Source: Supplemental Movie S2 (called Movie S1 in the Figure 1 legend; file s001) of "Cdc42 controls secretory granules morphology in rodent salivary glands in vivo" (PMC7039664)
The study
The authors remove the small GTPase Cdc42 from salivary acinar cells of mice, using Cre driven by the aquaporin 5 promoter, and examine secretory granules and regulated exocytosis.

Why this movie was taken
It follows regulated exocytosis in an anaesthetised living mouse (aquaporin5-Cre, Cdc42 fl/fl, mT/mG). The submandibular gland is exposed and imaged by confocal intravital microscopy. The mouse was injected subcutaneously with isoproterenol (0.02 mg/kg) to stimulate secretion. White is membrane-targeted GFP, which Cre-expressing cells make in place of membrane-targeted Tomato. Single greyscale panel. The printed clock runs from 00:00 to 03:30, apparently min:s, so about 2 s per frame. When the injection was given relative to 00:00 is not stated. A scale bar is drawn but its length is not given; the white arrow in the first frame is not explained.

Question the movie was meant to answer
How do secretory granules behave at the apical membrane of stimulated acinar cells lacking Cdc42?

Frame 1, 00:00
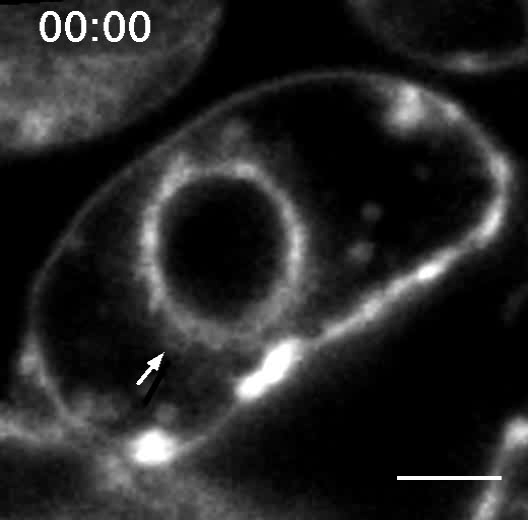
The system is a submandibular acinar cell, built to store salivary proteins in granules and release them on demand into narrow canaliculi, where its apical membrane faces the lumen. In salivary glands, isoproterenol acts through β-adrenergic receptors and cAMP to make granules fuse with that membrane. Plasma-membrane lipid and the GFP then spread into the granule, which lights up as a ring. From other work, an actomyosin coat normally drives its collapse within about a minute. The experiment asks whether fusion and collapse stay orderly without Cdc42, a regulator of actin and membrane traffic.

Membrane GFP marks this cell as Cre-recombined, and thus presumably Cdc42-deleted. Dark surroundings need not be empty, since unrecombined neighbours carry unseen Tomato. The two intense patches along one border are probably apical canaliculi, while the thin, dim outline on the opposite side suggests basolateral membrane. The large central ring, with its hazy rim, is most likely the nucleus wrapped in internal membranes, although a giant vacuole cannot be excluded from one frame.

No full granule-sized ring opens from either bright patch, so fresh fusion is not evident. A small knob, roughly one-eighth of the nuclear width, already projects from the smaller canaliculus into the cytoplasm; it could be a partly collapsed granule or simply a fold of apical membrane. Unfused granules would be unlabelled and could fill the dark cytoplasm; the few faint puncta may be endosomes or other vesicles.

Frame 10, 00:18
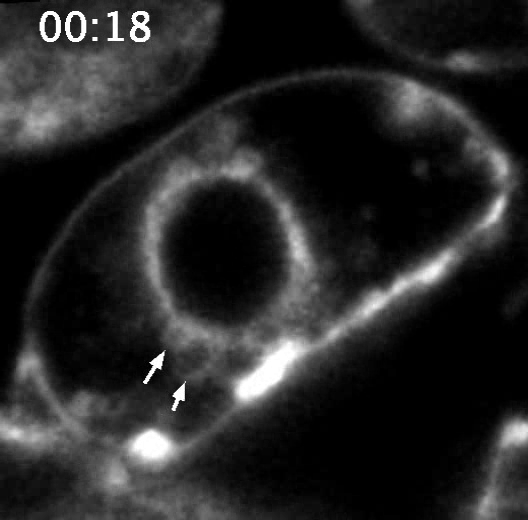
The cell now probably has at least one granule in contact with its apical membrane. Between the large central ring and the elongated canaliculus, a dim, round membrane outline is faintly present by 00:12, just after the second arrow appears beside it at 00:10, and is a clear, closed ring around a dark interior by 00:16–00:18. Membrane GFP probably diffused in through a fusion pore, outlining a granule that had been unlabelled. The ring lies slightly away from the bright patch, so it may join the lumen above or below this plane, or have fused with an already fused granule (compound exocytosis). An endocytic vesicle would look similar, and no pore is resolved.

Another round dark area lies between this ring and the canaliculus. It has no membrane outline of its own and could be an unfused, unlabelled granule pressed against the apical membrane.

Some of the last gain in clarity may be a focal shift, since distant puncta fade at the same moment, but the outline was visible before that. The ring has not collapsed. The large central ring stays essentially the same size, as a nucleus would.

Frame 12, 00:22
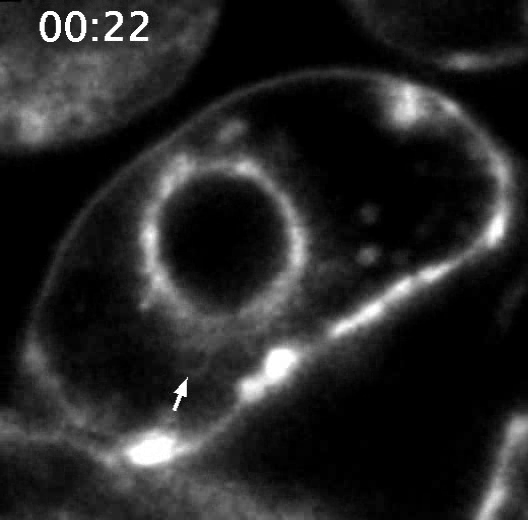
The granule-like compartment beside the canaliculus persists for about two more seconds, then nearly drops out of view, but this cannot be read as collapse. At 00:20 its membrane-GFP outline still encloses a dark interior of about the same size. By 00:22 only a faint arc remains near the single arrow left. A collapsing granule would be expected to shrink and brighten as its membrane folds toward the lumen, whereas this one dims without clear shrinkage.

The optical section has probably moved through the cell: the elongated canaliculus now appears as two beads, the wedge of membrane at the cell's far corner disappears, and vesicles sharpen in distant cytoplasm, all at once. The beads therefore more likely show an uneven lumen cut at another depth than apical membrane pinching or newly fused granules. The large central ring looks rounder, as a nucleus cut at another level could. The granule's fate remains open.

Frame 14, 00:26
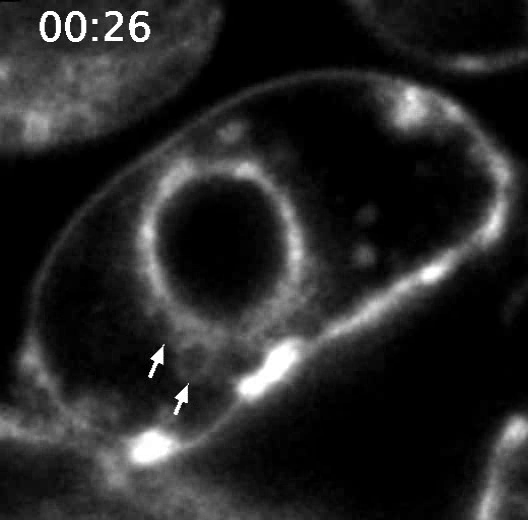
The granule-like compartment beside the canaliculus did not collapse. By 00:24 its membrane-GFP outline is back in nearly the same place, and by 00:26 it again encloses a dark interior against the hazy nuclear rim. Over the same seconds the two canalicular beads rejoin into one elongated patch, which supports the earlier view that the optical section moved and a continuous lumen was cut at different depths.

If this is the compartment first outlined around 00:12, it has stayed expanded for about 14 s. That is still within the normal lifetime of a fused salivary granule, so it does not yet indicate a defect without Cdc42. Its ring is about one-fifth of the nuclear width, so it is probably a little over 1 µm across, plausible for a secretory granule. Its position against the perinuclear membranes, with no visible link to the lumen, keeps an endosome or Golgi-derived vesicle possible. The arrow aimed at the nuclear rim, absent at 00:22, has returned, but no separate second granule is resolved there.

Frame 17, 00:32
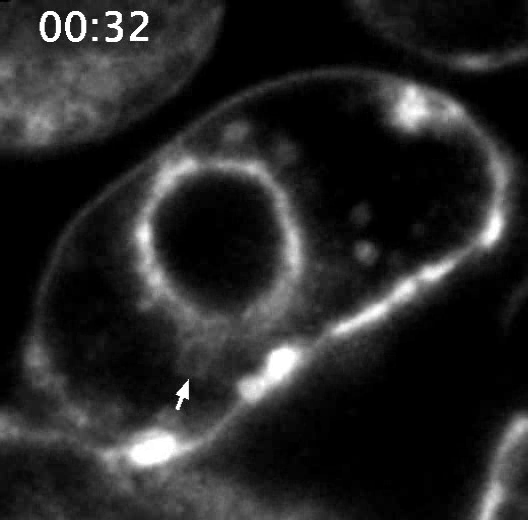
The granule-like compartment stays open for several more seconds, showing neither shrinkage nor gradual folding toward the lumen. Its membrane-GFP outline becomes a closed ring around a dark interior at 00:28 and 00:30, slightly elongated at the end but about as wide as before. If it is the compartment outlined from 00:12, it has now persisted about 18 s, still too short to suggest that collapse is delayed without Cdc42. The authors' arrow at the nuclear rim is last present at 00:28, but no granule was resolved there to judge.

The loss of clarity at 00:32 is probably not collapse. The canaliculus becomes beaded again, the cell outline shifts and distant vesicles sharpen at the same moment, much as at 00:22, so tissue movement has probably changed the optical section.

The clearest views weaken the case for fusion somewhat: the ring abuts the perinuclear membranes, shows no neck to the canaliculus and is far dimmer than the apical membrane. Folded apical membrane would look brighter than a smooth granule, so fusion out of plane remains possible, as does an endosome or Golgi-derived vesicle.

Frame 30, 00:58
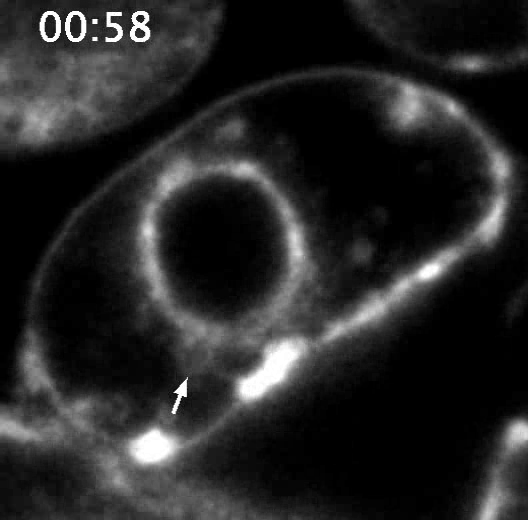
The granule-like compartment near the perinuclear membranes may be starting to lose its open shape. It returns repeatedly after brief fading: its outline is faint at 00:36 and 00:44, it is a grey, nearly filled disc at 00:46, almost invisible at 00:50, and a somewhat tighter grey profile at the arrow by 00:58. A filled profile could be a granule collapsing as its membrane folds, or a cut near its edge. The canaliculus switches between beaded and joined, and distant vesicles dim and sharpen along with it. Tissue movement, probably breathing or heartbeat, therefore still explains much of the change, including the broader apical patch at 00:58. If this is the compartment outlined from 00:12, it has lasted about 46 s, close to but not beyond normal collapse time.

The dark area between this profile and the canaliculus was already present when the ring formed. At 00:58 a faint line also borders dark cytoplasm below it. These are more likely unlabelled granules shown up by the membrane haze around them than newly fused ones. No new fusion is evident.

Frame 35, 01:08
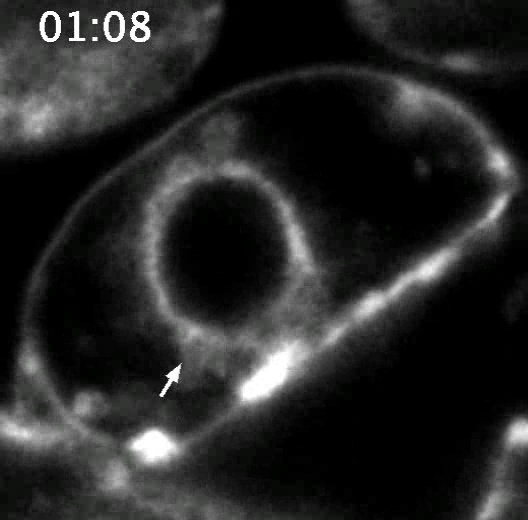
The cell is probably losing its first granule-like compartment. The grey disc beside the nucleus is still recognisable at 01:02–01:04, smaller and less hollow than the open ring of 00:30. By 01:08 it merges with membrane haze along the nuclear rim, and the authors' arrow has moved back toward that rim. If it is the compartment outlined from 00:12, its open life was about 55 s, close to the normal pace of collapse in other work. No bright remnant is seen entering the canaliculus, however, and the section is changing at the same time, so drift out of view remains possible.

The dark area between this profile and the canaliculus remains recognisable, though its border weakens after 01:02. It is more likely an unfused, unlabelled granule set against hazy internal membranes than a fused one, since it has no outline of its own.

Near the smaller canaliculus, a compact vesicle about one-fifth of the nuclear width emerges from diffuse membrane by 01:06. It lies beside the lateral cell border, with no visible link to the lumen, so an endosome is as plausible as a fused granule. Vesicles beyond the nucleus fade or sharpen at the same time, so it may simply have moved into focus.

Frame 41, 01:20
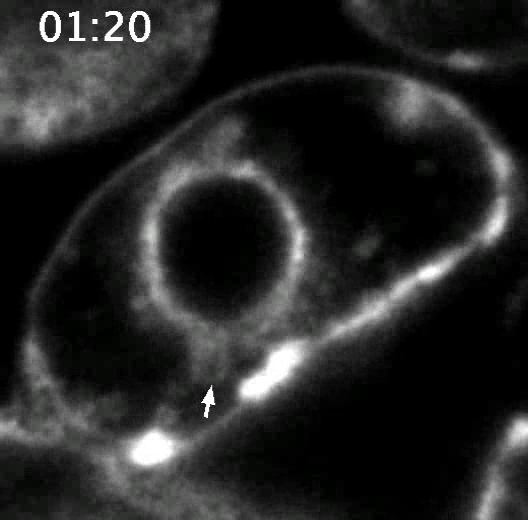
The cell appears to replace its first compartment with another. The first profile stays a blunt swelling of the nuclear rim until about 01:14, and its arrow is last seen at 01:16, now pointing at the rim itself. At 01:16 the authors place a second arrow nearer the elongated canaliculus. By 01:20 a short column of membrane GFP reaches toward that arrow's tip, slightly to the canalicular side of where the first ring lay. The simplest reading is that the first compartment was lost about a minute after it appeared and a neighbouring granule is now gaining membrane label. Fusion of that granule with the first (compound exocytosis) could do this, but no ring or neck is resolved. A shifted view of the same compartment, or a Golgi-like extension of the perinuclear membranes, remains possible.

The column is clearest when the canaliculus turns beaded and a distant vesicle sharpens, so a changed optical section probably contributes. The compact vesicle near the smaller canaliculus has blurred into diffuse membrane, supporting the view that it had only moved into focus.

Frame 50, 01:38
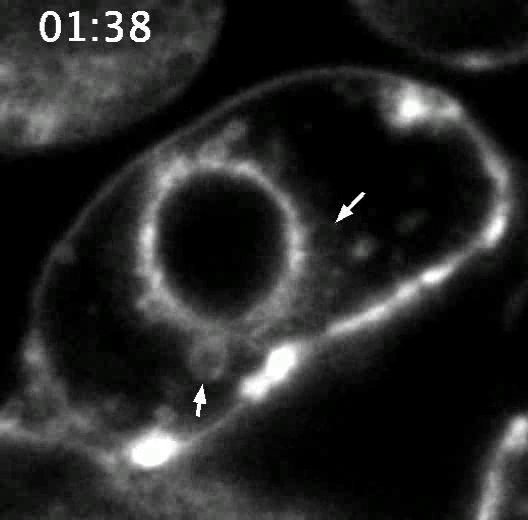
The cell again holds an open, granule-sized compartment between its nucleus and the canaliculi. The blunt column of 01:20 shows a darker centre from about 01:26 and resolves into a closed membrane-GFP ring by 01:32. The ring persists at 01:36 and 01:38 although distant vesicles dim and brighten, so a single favourable optical section is unlikely to have created it. Its centre lies about two-fifths of a ring diameter nearer the elongated canaliculus than the first ring did, after allowing for movement of the nucleus. This is therefore probably a second compartment, about 20 s old, rather than the first one persisting, though displacement of one object cannot be excluded. No neck to the lumen is resolved.

Along another side of the nucleus, a new arrow appears at 01:34. By 01:36–01:38 it marks a round, dark space with a very dim outline, which may be a third granule just beginning to take up membrane GFP.

A dim ring also appears at 01:34 just above the small knob on the smaller canaliculus. It fades again by 01:38, so it may be passing through the section.

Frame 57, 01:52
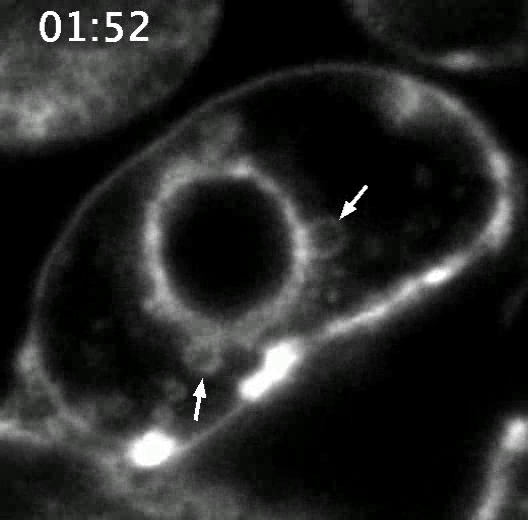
The cell gradually labels a third granule-sized compartment, on the side of the nucleus where the newer arrow had marked a dark, barely outlined space. The outline remains very dim through 01:42, strengthens around 01:44, and by 01:48 membrane GFP draws a thin ring against the nuclear rim, about one-fifth of the nuclear width, which persists at 01:50 and 01:52. Vesicles on the nucleus's far side look similar at 01:42 and 01:50, so a focal shift alone explains this less well.

An outline that brightens at nearly constant size fits GFP spreading into an existing granule after fusion. Yet the ring is far dimmer than the canaliculi and shows no neck to them, so it would need an out-of-plane lumen or another fused granule. An endosome drifting into the section remains possible.

The second compartment, nearest the elongated canaliculus, is a crisp ring at 01:44–01:46. It is greyer at 01:48–01:50, then ringed but smaller at 01:52, about 36 s after its arrow appeared. That may be the start of collapse.

The ring above the knob on the smaller canaliculus is back and clear by 01:50.

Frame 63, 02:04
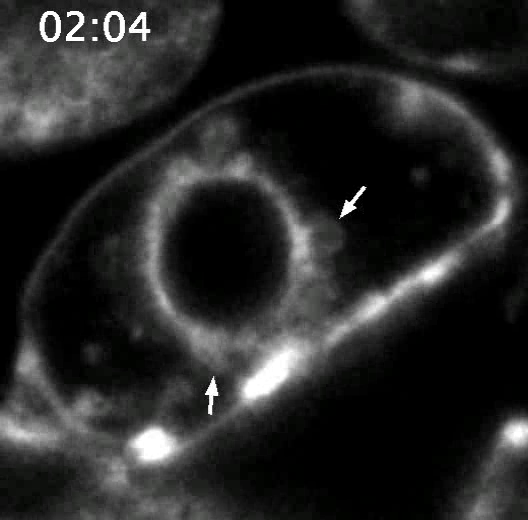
The marked compartments now behave differently. The second, nearest the elongated canaliculus, loses its open ring after 01:52. Its dark centre fills in by about 01:56, and by 02:04 only a narrower, blunt wedge of membrane GFP remains against the nuclear rim. The third stays open at about the same size and is outlined especially clearly at 02:00 and 02:02. General blur therefore cannot explain the second ring's loss, although a tilt or local shift in depth could contribute.

The second is probably collapsing, 40–50 s after its arrow appeared at 01:16. That pace is ordinary for a salivary granule in other work, so it does not suggest delay without Cdc42. But no remnant is seen reaching the lumen.

The ring above the smaller canaliculus stays open throughout, and from 02:00 diffuse membrane joins it to the apical patch below, which makes it a candidate for a fused granule. A similar ringed vesicle lies on the nucleus's opposite side, near the basolateral membrane, at 01:58. Such rings are therefore not confined to the apical cytoplasm, so endosomes or Golgi-derived vesicles remain serious alternatives to fused granules.

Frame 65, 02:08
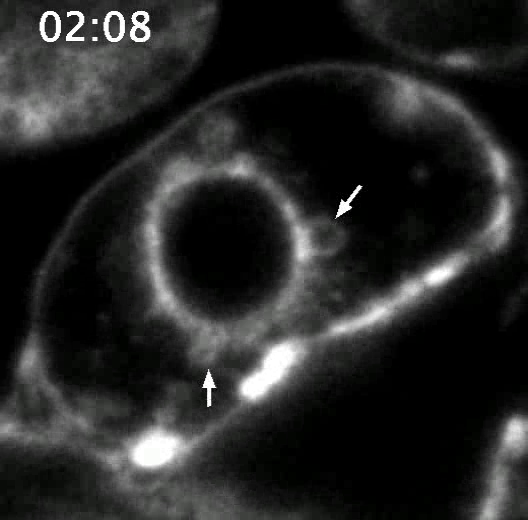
The cell keeps a reduced second compartment. The blunt wedge of membrane GFP at 02:04 and 02:06 becomes a rounded profile by 02:08, with a slightly darker middle, in the same place against the nuclear rim but smaller than the open ring of 01:40–01:46. It is therefore not gone, and partial collapse about 50 s after its arrow appeared fits better than either full persistence or full loss. The third compartment stays open at similar size and is now a crisp ring touching the nuclear rim. The elongated canaliculus turns beaded and scattered vesicles fade at 02:08, so a changed optical section probably explains both sharper outlines.

The smaller canaliculus offers a better candidate for fusion: a faint strand links it to a dim ring at 02:06, and a short stub still projects into the cytoplasm at 02:08. That could be the neck of a fused granule, or a second, partly collapsed granule between ring and lumen. An unattached vesicle overlapping the lumen's glow could look the same.

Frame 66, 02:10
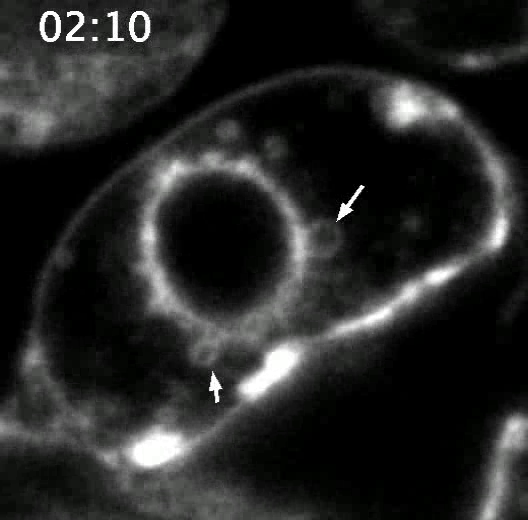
The cell keeps both marked compartments, and the second is again visibly hollow: the rounded profile of 02:08 resolves into a small, closed ring of membrane GFP around a dark centre, beside the nucleus. It is about two-thirds as wide as the open ring of 01:36–01:46, so real shrinkage is likely, although this frame alone cannot exclude a cut at another depth. About 54 s after its arrow appeared, partial collapse would not be unusual. The third ring stays about the same size, only dimmer.

The membrane at the cell's far corner brightens sharply within 2 s, while nearby perinuclear vesicles sharpen and the cell outline shifts. A changed optical section, probably reaching another canaliculus or folded membrane, explains this better than sudden granule fusion. Salivary acinar cells do keep stable patches of deeply folded basolateral membrane (PMC12970338).

The ring above the smaller canaliculus blurs in this section, but the stub beneath it remains as the knob seen since the start.

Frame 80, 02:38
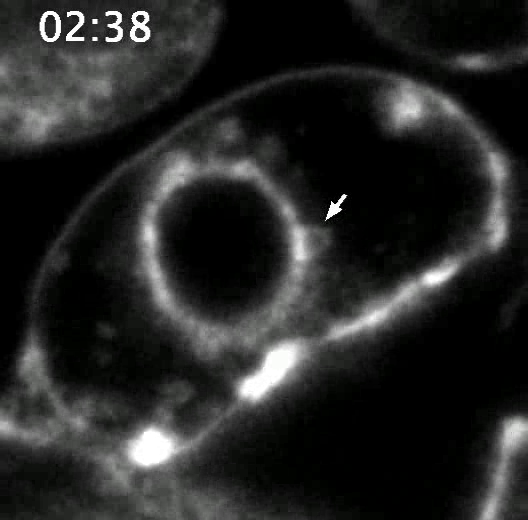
The cell is shrinking both marked compartments. The second keeps a tiny dark centre until about 02:22 while its membrane-GFP ring tightens, becomes a blunt bump by 02:24–02:28, when its arrow is last present, and by 02:38 barely stands out from the perinuclear membranes. From its arrow's appearance at 01:16 that is about 70 s.

The third contracts more gradually. It is still hollow at 02:28 but already a visibly smaller ring than at 02:02, and by 02:34–02:38 it is small and grey; its reach beyond the nuclear rim has fallen to about 60% of its earlier value. The decline is graded through several changes of section, so it is more than a focal flicker. Shrinkage in place fits actomyosin-driven collapse, without showing that step directly. Neither compartment is seen entering the canaliculus, so endosomes or Golgi-derived vesicles remain possible.

The ring above the smaller canaliculus does the opposite: it stays open at about the same size, and a narrow strand joins it to the knob on the lumen at 02:22 and 02:38. A fused granule that is not collapsing is a good explanation.

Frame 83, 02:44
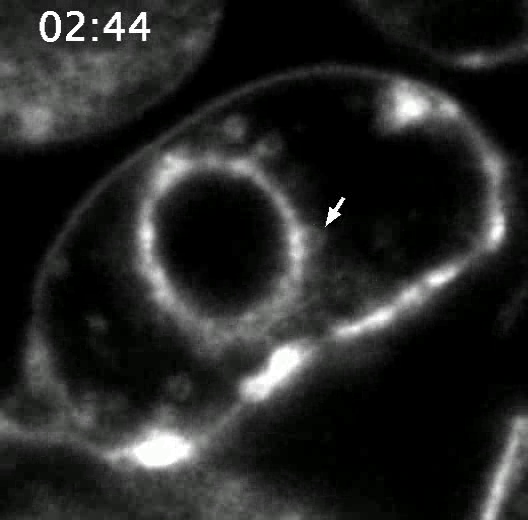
The cell nearly completes the loss of its third marked compartment. The membrane-GFP profile beside the nucleus stays small and grey from 02:38 to 02:42, much tighter than the ring of 02:02, then is only a faint bump by 02:44. Because the shrinkage was already graded over the preceding half minute, this looks like the end of a collapse about 68 s after its outline first appeared, rather than a sudden disappearance. However, the final fading coincides with the smaller canaliculus widening along the cell border, the elongated one becoming two-lobed and vesicles beyond the nucleus sharpening, so tissue movement has probably exaggerated the last step. A life of about a minute argues against a large, uniform delay without Cdc42.

The second compartment does not return, which supports its real loss.

The ring above the smaller canaliculus persists at similar size, even through that shift. Its narrow link to the knob is not continuous in this section, so a fused granule and a nearby endosome both remain possible.

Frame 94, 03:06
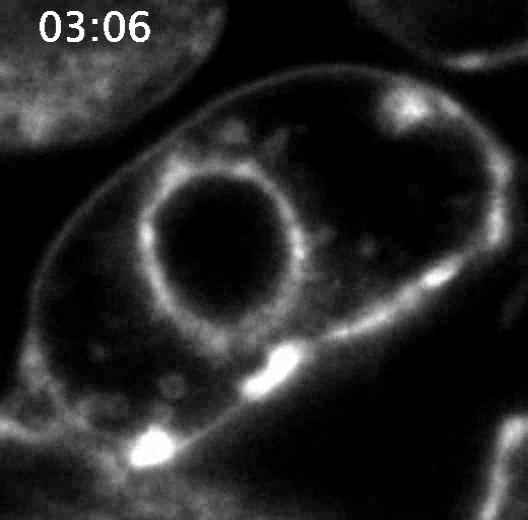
The cell's third marked compartment does not reopen. Its site is flat from 02:46 to 02:54, and its arrow is last present at 02:48. A small spur of membrane GFP then projects from the nuclear rim there from 02:56 to 03:06. The spur could be a remnant of the compartment re-entering the section or another internal membrane; either way no open ring returns, which supports real shrinkage. If this was a fused granule, most of its membrane collapsed within a little over a minute, but none is seen reaching the lumen.

A separate small punctum appears at 02:48 in the cytoplasm between the nucleus and the cell border. It is about half a granule ring's width and stays nearly in place. It is probably an endosome, perhaps carrying retrieved membrane, though it may have entered with the altered section.

The ring above the smaller canaliculus fades around 02:46–02:52, then returns about the same size and clearly hollow. Between it and the lumen sits the knob present since the start, itself faintly hollow at 03:02, so two granules fused in series are possible. If the ring is one object, it has stayed open for over 90 s.

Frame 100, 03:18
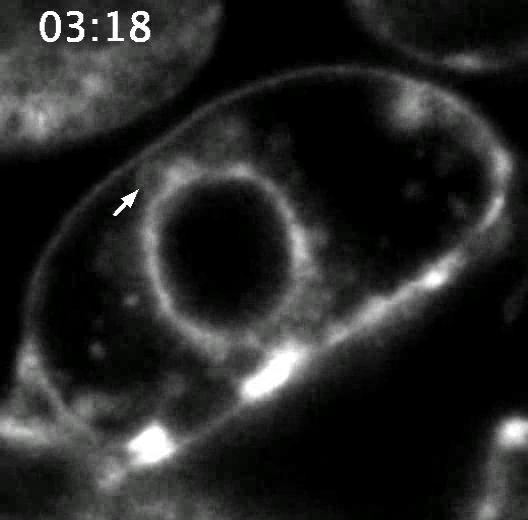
The cell probably shows a fourth faint membrane-GFP compartment, this time between the nucleus and the thin basolateral membrane. The authors mark that spot from 03:12, and a dim, granule-sized grey profile is discernible at the arrow's tip by 03:14, persisting to 03:18 without a clear dark centre. Its position, across the nucleus from the bright canaliculi, makes direct apical fusion hard to explain without an unseen lumen above or below. An endosome or Golgi-derived vesicle is at least as likely, which adds to the doubt about the earlier rings.

A compact punctum in nearby cytoplasm emerges around 03:12 and stays nearly in place, probably an endosome. The far-corner membrane patch grows dimmer and more diffuse over the same seconds, so a gradual change of section may reveal both structures.

The ring above the smaller canaliculus shows its clearest link to the lumen so far: at 03:12–03:14 a narrow stalk of membrane GFP runs from the ring through the knob to the bright apical membrane. It then blurs by 03:18 without visibly entering the lumen, so its collapse is not established. The third compartment's spur stays faint and does not reopen.

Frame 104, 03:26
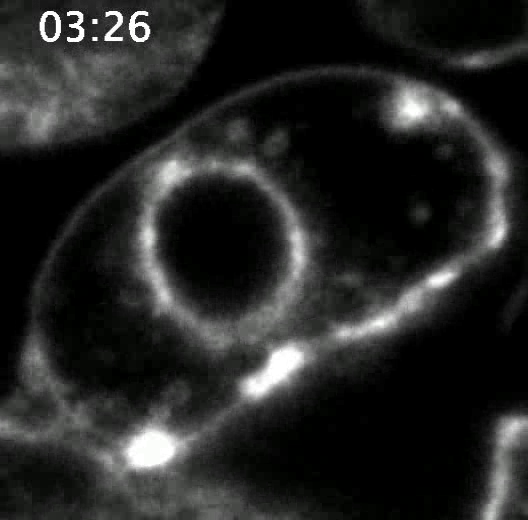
The cell keeps its fourth marked compartment, between the nucleus and basolateral membrane, for only a few more seconds of clear view. A dim, rounded membrane-GFP profile persists at the arrow's tip from 03:20 to 03:24, and a small ring abuts the nuclear rim beside it at 03:22. By 03:26 the arrow is gone and only a bright cap on the rim remains. This is not good evidence of collapse: within the same 2 s the far-corner patch brightens sharply, two vesicles beyond the nucleus sharpen and the puncta in cytoplasm on the other side disappear. Tissue movement has probably brought another section into view, much as at 02:10.

The ring above the smaller canaliculus is back by 03:24, and at 03:26 it is hollow and touches the knob on the lumen through a short strand. Its blurring at 03:18 was therefore probably not collapse. A link that recurs at 02:38, 03:14 and 03:26 strengthens the case for a fused granule that stays open, although overlap with the lumen's glow remains possible.

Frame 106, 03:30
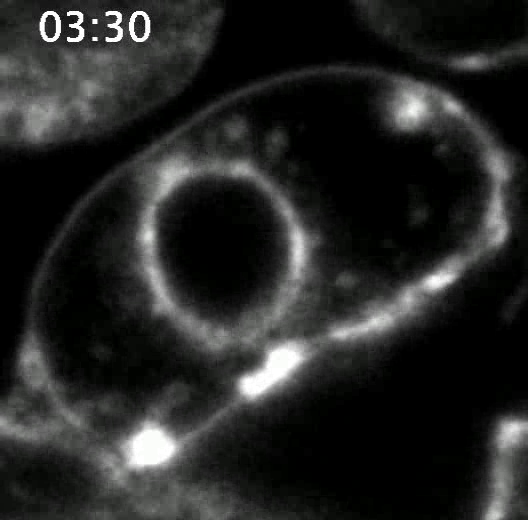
The cell ends the movie without another clear fusion or collapse. Above the smaller canaliculus, the dim ring and its strand of membrane GFP persist at 03:28. By 03:30 the ring is greyer and less hollow but no smaller, and the strand is still faintly visible. First seen at 01:34, this ring may have stayed open for almost two minutes, and no membrane is seen folding into the lumen.

The fourth compartment does not reappear, and the cap on the nuclear rim becomes more diffuse. Since vesicles beyond the nucleus blur while a small punctum near the lateral border sharpens, tissue movement probably explains these changes.

Overall, the canaliculi keep their form, with no sustained swelling. Three marked compartments probably appeared in turn and shrank over roughly a minute each, although none showed a resolved link to the lumen. The ring at the smaller canaliculus has the best link and did not shrink, so it is the best candidate for slow integration. Without a control cell, this movie alone cannot establish a Cdc42 effect.

